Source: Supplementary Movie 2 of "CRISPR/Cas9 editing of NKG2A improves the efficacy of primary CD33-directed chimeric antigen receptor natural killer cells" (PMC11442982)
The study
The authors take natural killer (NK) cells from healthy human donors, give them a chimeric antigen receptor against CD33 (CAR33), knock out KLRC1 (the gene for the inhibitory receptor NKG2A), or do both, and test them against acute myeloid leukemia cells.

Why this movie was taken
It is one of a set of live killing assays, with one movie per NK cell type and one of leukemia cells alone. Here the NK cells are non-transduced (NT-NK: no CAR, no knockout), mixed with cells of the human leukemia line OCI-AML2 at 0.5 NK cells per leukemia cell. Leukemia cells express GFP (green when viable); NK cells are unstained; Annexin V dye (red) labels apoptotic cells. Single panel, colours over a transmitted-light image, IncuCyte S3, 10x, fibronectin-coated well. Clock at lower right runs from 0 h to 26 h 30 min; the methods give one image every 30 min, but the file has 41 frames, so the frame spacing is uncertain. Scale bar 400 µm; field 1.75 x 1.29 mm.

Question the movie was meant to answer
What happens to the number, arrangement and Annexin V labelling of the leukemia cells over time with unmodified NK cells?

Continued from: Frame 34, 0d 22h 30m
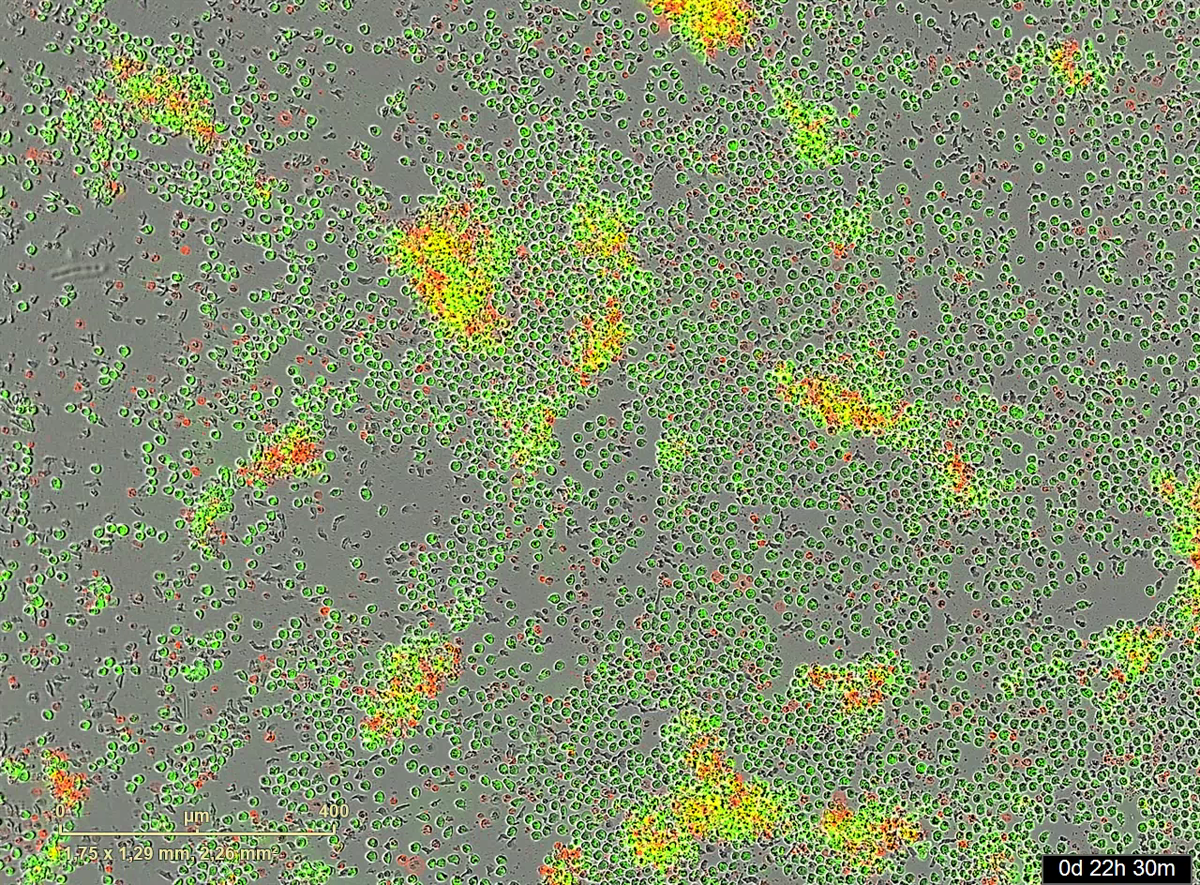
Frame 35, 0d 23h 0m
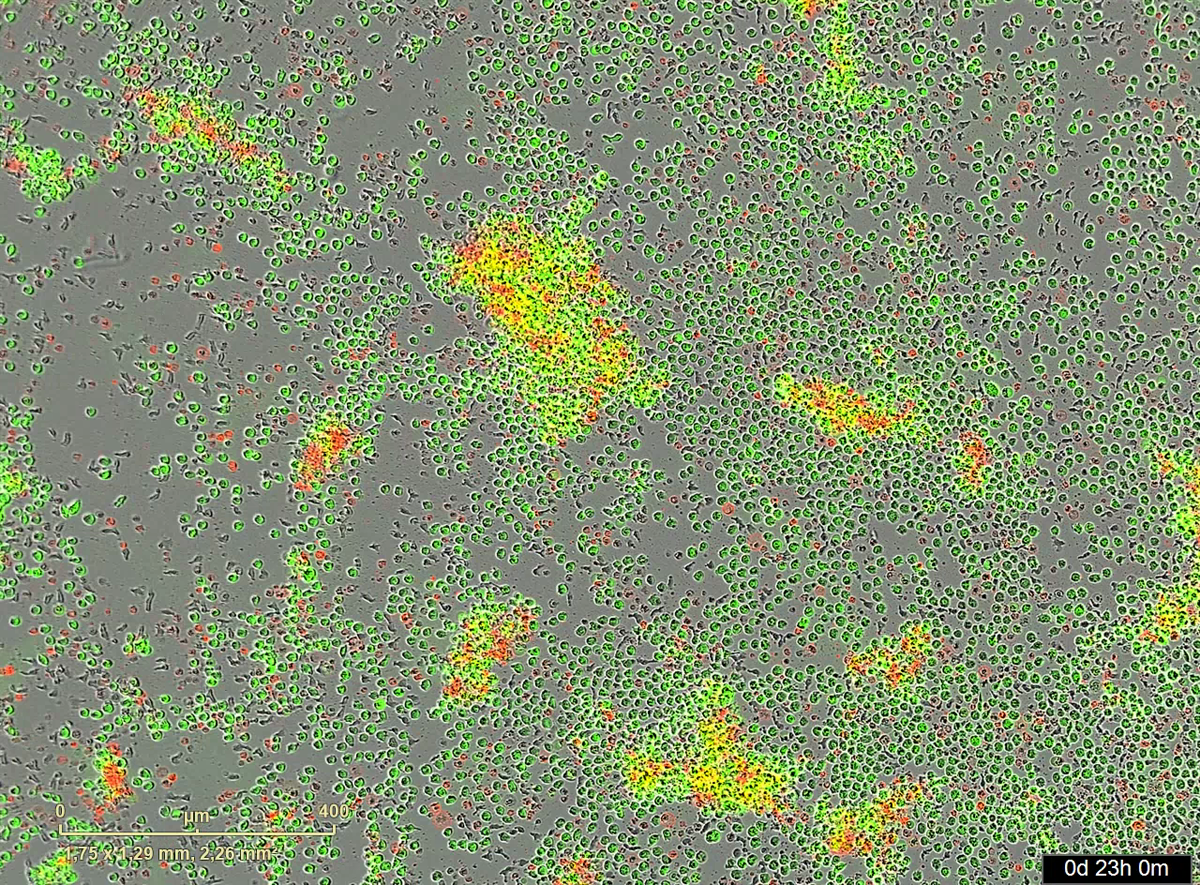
The dying cores and the viable leukemia cells between them have collapsed into one large central aggregate, probably by crowding rather than new death. The large upper-left core travels another roughly 75 µm toward the centre and meets the central cores, which shift much less. Viable cells in the narrowing gap are apparently packed or piled into the mass, where GFP-rich areas still separate Annexin V-rich patches that probably descend from the original cores. Stacked cells can mimic double labelling here, so its broad GFP and Annexin V overlap does not show that the trapped cells are dying.

Other cores on the left and lower centre shift the same way by about 35–90 µm, while the centre-right core stays nearly still. NK cells crawling with bound targets, followed by cohesion on contact, probably explain this convergence and help hold the mass together. The wedge at the upper edge has mostly left the field again.

Viable cells still carpet the centre and right with only scattered Annexin V-positive singles, so there is no sign of net clearance.

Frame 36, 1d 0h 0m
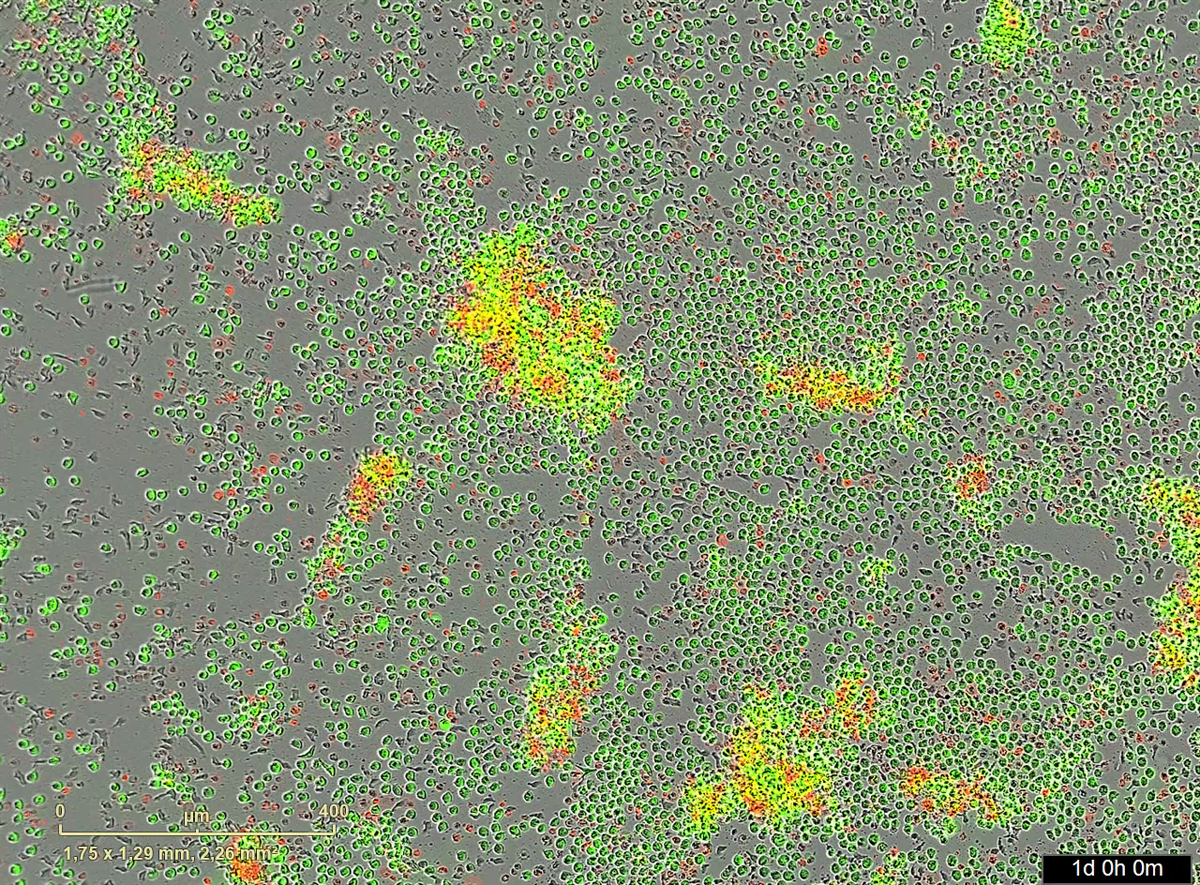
The leukemia cells in the central aggregate stay together for the hour while its surroundings move. The mass rounds up, and its GFP-rich and Annexin V-rich patches remain mixed, so close packing has not visibly spread apoptosis through it. Its persistence suggests real cohesion, from leukemia cell adhesion, sticky dying cells or bound NK cells, though earlier aggregates later came apart.

Below it, several dying cores travel roughly 80–120 µm toward the right. The largest of these meets a smaller core coming the opposite way, and they join. The main centre-right core moves about 80 µm upward, while the small core beside it and the central aggregate stay in place. Such different paths over short distances fit local pulling by NK cells better than a current. The core on the left gains a tail of mostly viable cells, probably gathered from nearby.

A nearly bare gap opens beside the right-hand core with little Annexin V, consistent with displacement. After a day, viable leukemia cells still carpet the centre and right with only scattered Annexin V-positive singles: unmodified NK cells have produced no visible net clearance, although division may mask some killing.

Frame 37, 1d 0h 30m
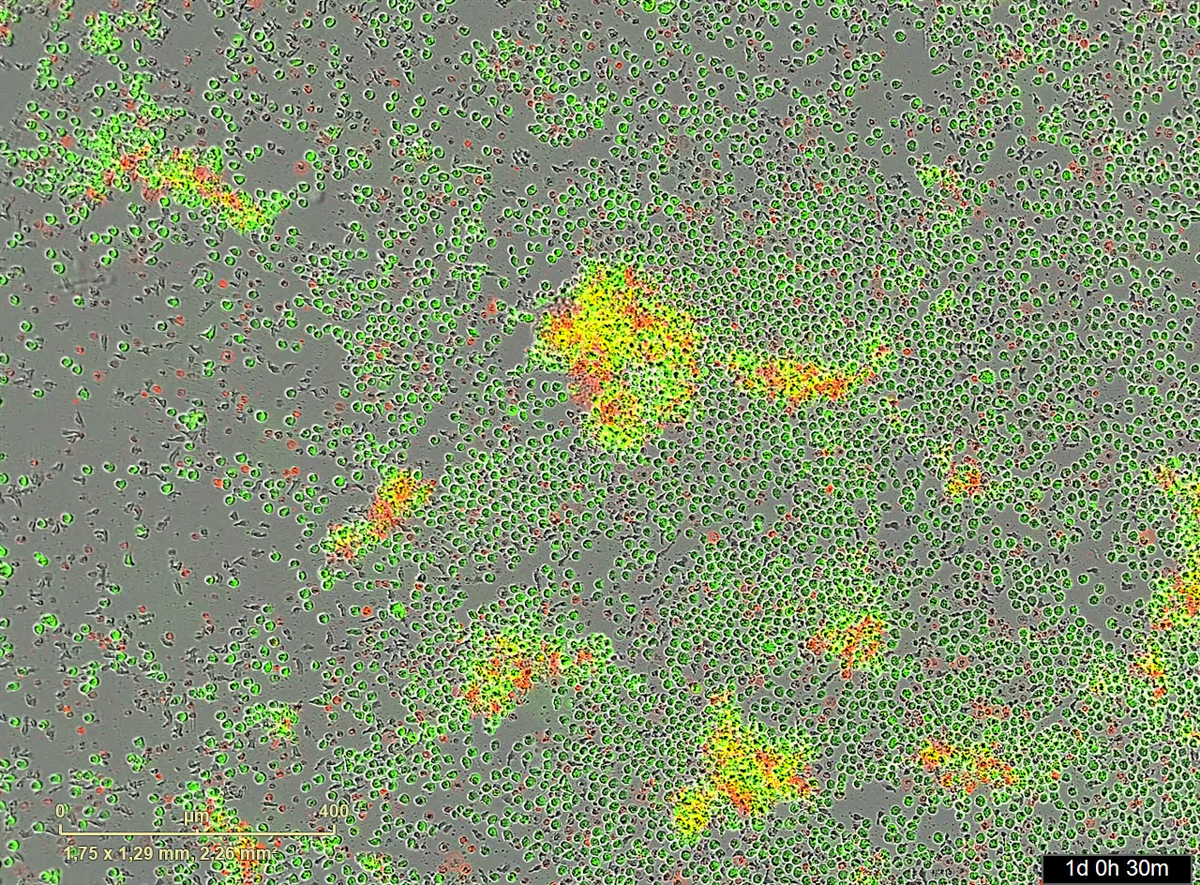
The central aggregate now travels as one body, strengthening the case that its leukemia cells really cohere. It moves roughly 135 µm, mainly rightward, and becomes slightly more compact, still carrying distinct GFP-rich and Annexin V-rich patches. The centre-right core shifts about 45 µm the opposite way, so the two nearly touch. NK cells bound in both, crawling and pulling on cells between them, probably bring them together.

The lower cores joined at 24 h have separated again, the smaller one moving about 80 µm upward, so touching did not bind them firmly. Cohesion therefore differs between aggregates, perhaps with contact area or time in contact.

GFP-positive, Annexin V-negative cells have refilled much of the sparse ground beneath the central mass within 30 minutes, far too fast for division. Annexin V-positive singles stay scattered there, some large and pale, so unmodified NK cells still produce no visible clearance or spreading wave of death.

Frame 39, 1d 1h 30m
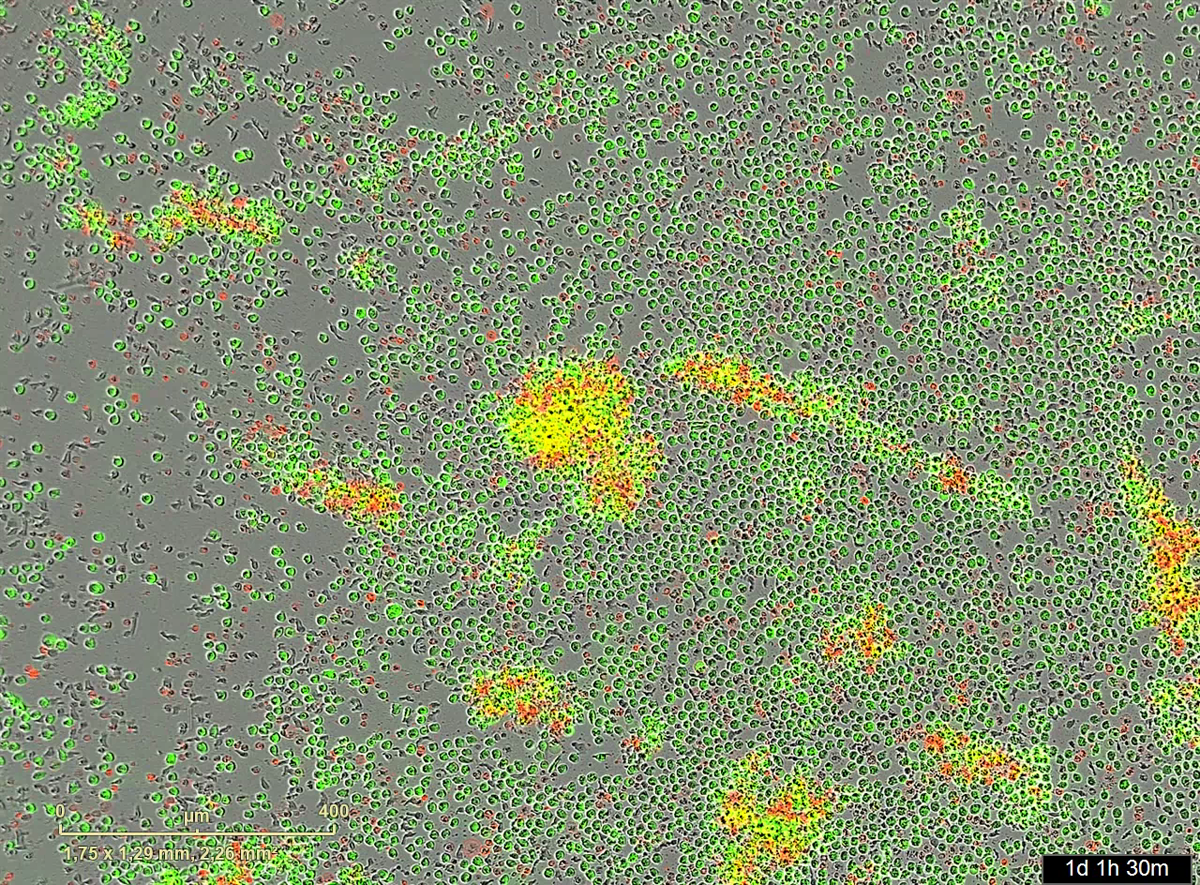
The central leukemia aggregate again moves as one body, while a looser neighbour is drawn out into a strand. The aggregate moves roughly 130 µm down and left, partly reversing its last move, and keeps its GFP-rich and Annexin V-rich patches. It touches the centre-right core by 25 h, but they have parted by 25 h 30 min, so contact alone does not bind them. That core stretches toward a smaller Annexin V-positive clump, and viable cells bridge them in a strand over 500 µm long.

The left-central core turns by well over 45° with little net travel, as unequal pulling by NK cells at its ends could do. Close by, one large, bright GFP-positive cell or tight clump stays nearly fixed, which shows that neighbouring leukemia cells are not all carried along and argues against a general current.

A gap open in the lower centre at 25 h refills within 30 minutes, too fast for division. Annexin V-positive singles stay scattered, so unmodified NK cells still show no visible net clearance.

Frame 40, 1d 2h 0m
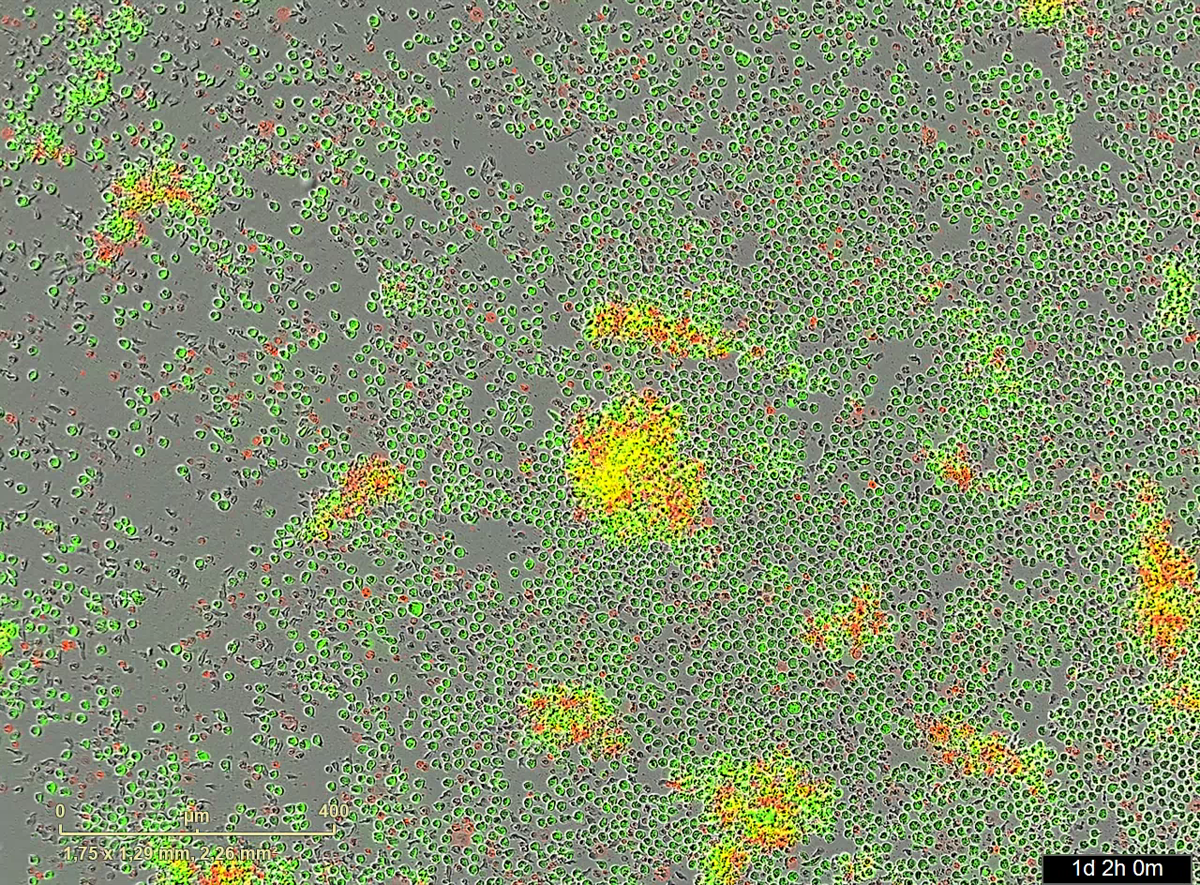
The stretched leukemia strand has now pulled apart, while the central aggregate stays together and rounds up. The dying core at one end of the strand moves roughly 140 µm up and left, but the small Annexin V-positive clump at the other end stays almost fixed. The viable bridge between them has dispersed, leaving sparse ground with little Annexin V. Stretching can therefore precede separation after all, as I first suggested at 20 h, depending on how firmly the linking cells cohere.

The central aggregate moves about 115 µm the opposite way, down and right, folding its lower lobe into a compact mass with patchy Annexin V. Its cells probably cohere strongly enough to resist being pulled apart, with bound NK cells perhaps helping. The left-central core turns again with little net travel, consistent with changing traction around it.

A bare patch opens behind the aggregate, too quickly and with too little Annexin V to suggest killing. Elsewhere viable cells still form dense carpets with scattered Annexin V-positive singles, so unmodified NK cells show no visible net clearance.

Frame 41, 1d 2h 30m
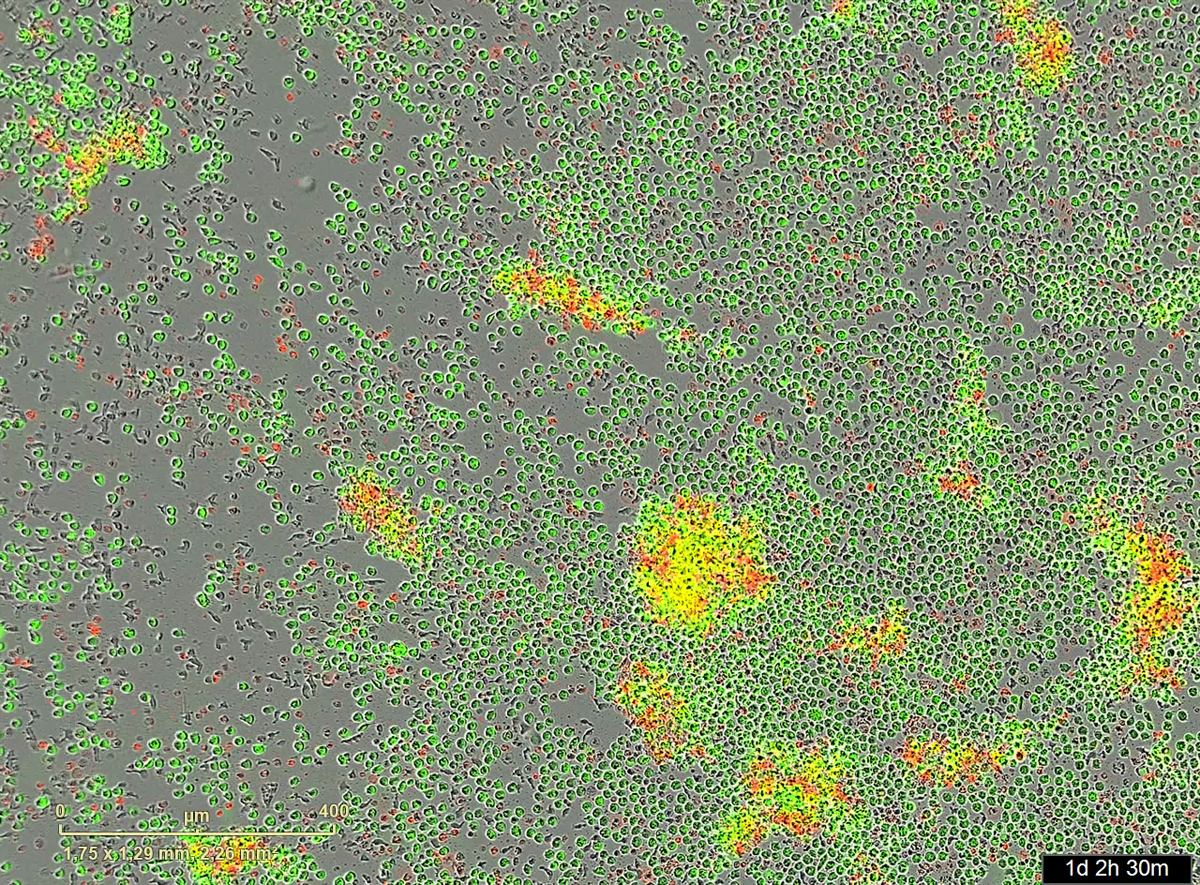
In the last interval the leukemia aggregates shear past one another without breaking up. The central mass travels roughly 160 µm down and right and stays rounded with patchy Annexin V, while the core above it moves about 135 µm up and left. The left-central core between these paths swings through roughly a right angle. NK cells pulling on each clump from different sides probably drive these opposed movements. The bright GFP-positive cell or clump near it has apparently moved about 60 µm, so it too can be displaced.

The ground between the parting masses thins, and a corridor toward the upper left is almost emptied. Both hold little Annexin V, so they record displacement.

At the end, GFP-positive, Annexin V-negative cells still carpet the centre and right, with Annexin V in mobile cores and scattered singles. Over 26.5 hours such viable cells outside the cores increase about 1.8-fold, compared with about 3-fold in the leukemia-alone well, while Annexin V-positive area nearly triples, compared with a rise of about one half there. Unmodified NK cells therefore probably kill enough to slow leukemia growth but not to reverse it.

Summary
Natural killing requires an NK cell to crawl to a target, form a synapse and have activating signals outweigh inhibitory ones, including NKG2A. Here NKG2A is intact and CAR33 absent. At 0 h, GFP-positive leukemia cells lie mostly single and Annexin V-negative, among elongated, presumably NK, cells. Mixed clusters form from 1.5 h, and by 7 h their cores are rich in Annexin V. Leukemia cells alone form no such clusters and show almost no early rise in Annexin V, so both depend on NK cells.

From 10 h the clusters join, split and move, often by 50–150 µm between images. Leukemia cells alone hold their relative positions within a few micrometres over 30 min, so NK traction probably drives this rather than medium movement, although no NK cell is seen pulling. Viable cells outside the cores stay nearly level from 3 to 10 h, then increase. They spread from 14 h into broad carpets that are nearly continuous centrally and on the right by 20 h. A large aggregate assembles at 23 h and persists to 26.5 h.

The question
Largely answered. Unmodified NK cells slow the leukemia but do not clear it. Viable cells outside the cores rise about 1.8-fold in this field over 26.5 h, against about 3-fold with leukemia cells alone (one field each). Their arrangement changes from scattered cells (0 h) to mixed clusters (3–7 h), then to shifting aggregates within carpets (14 h onward). Annexin V-positive area rises from 3% of the field to 10% at 18.5–19 h and ends near 8%; alone, it goes from 1.4% to about 2%. About four fifths of it lies in the aggregates from 16 h, while carpets contain only scattered labelled cells and no spreading front of death.

This agrees with earlier work in which unmodified NK cells controlled OCI-AML2 at best (PMC9007937). In the companion KLRC1-knockout well, viable cells outside the cores fall by about 90%, which supports NKG2A as one brake here, if donors and NK doses match. The movie cannot give the killing rate: crowding, stacking and traffic across the field edges limit counting, and NK cells are unstained.

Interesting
Many cells in the cores carry both GFP and Annexin V at 7 h and still at 26.5 h. Leukemia cells may stay intact long after exposing phosphatidylserine, or newly dying cells may keep replacing lost ones; stacking can mimic this. Confidence is moderate. Confocal tracking with caspase-3/7 and membrane-integrity dyes would separate these.

The left third of the field stays near 500 viable cells outside the cores throughout, while the centre and right roughly double. In the leukemia-alone well the left third becomes the densest, so its place in the well does not by itself keep it sparse. Local NK control, or NK cells moving leukemia cells elsewhere, could explain it. Confidence is low with one field per condition. Labelled NK cells, whole-well imaging and replicate wells would test it.

Annexin V-rich aggregates travel as units, while viable carpets disperse and reform. Bound NK cells, dying cells or debris may glue the cores and perhaps limit NK access to other targets. Confidence is moderate that NK cells are needed, low for the glue. LFA-1 blockade, DNase and caspase inhibition could distinguish these.

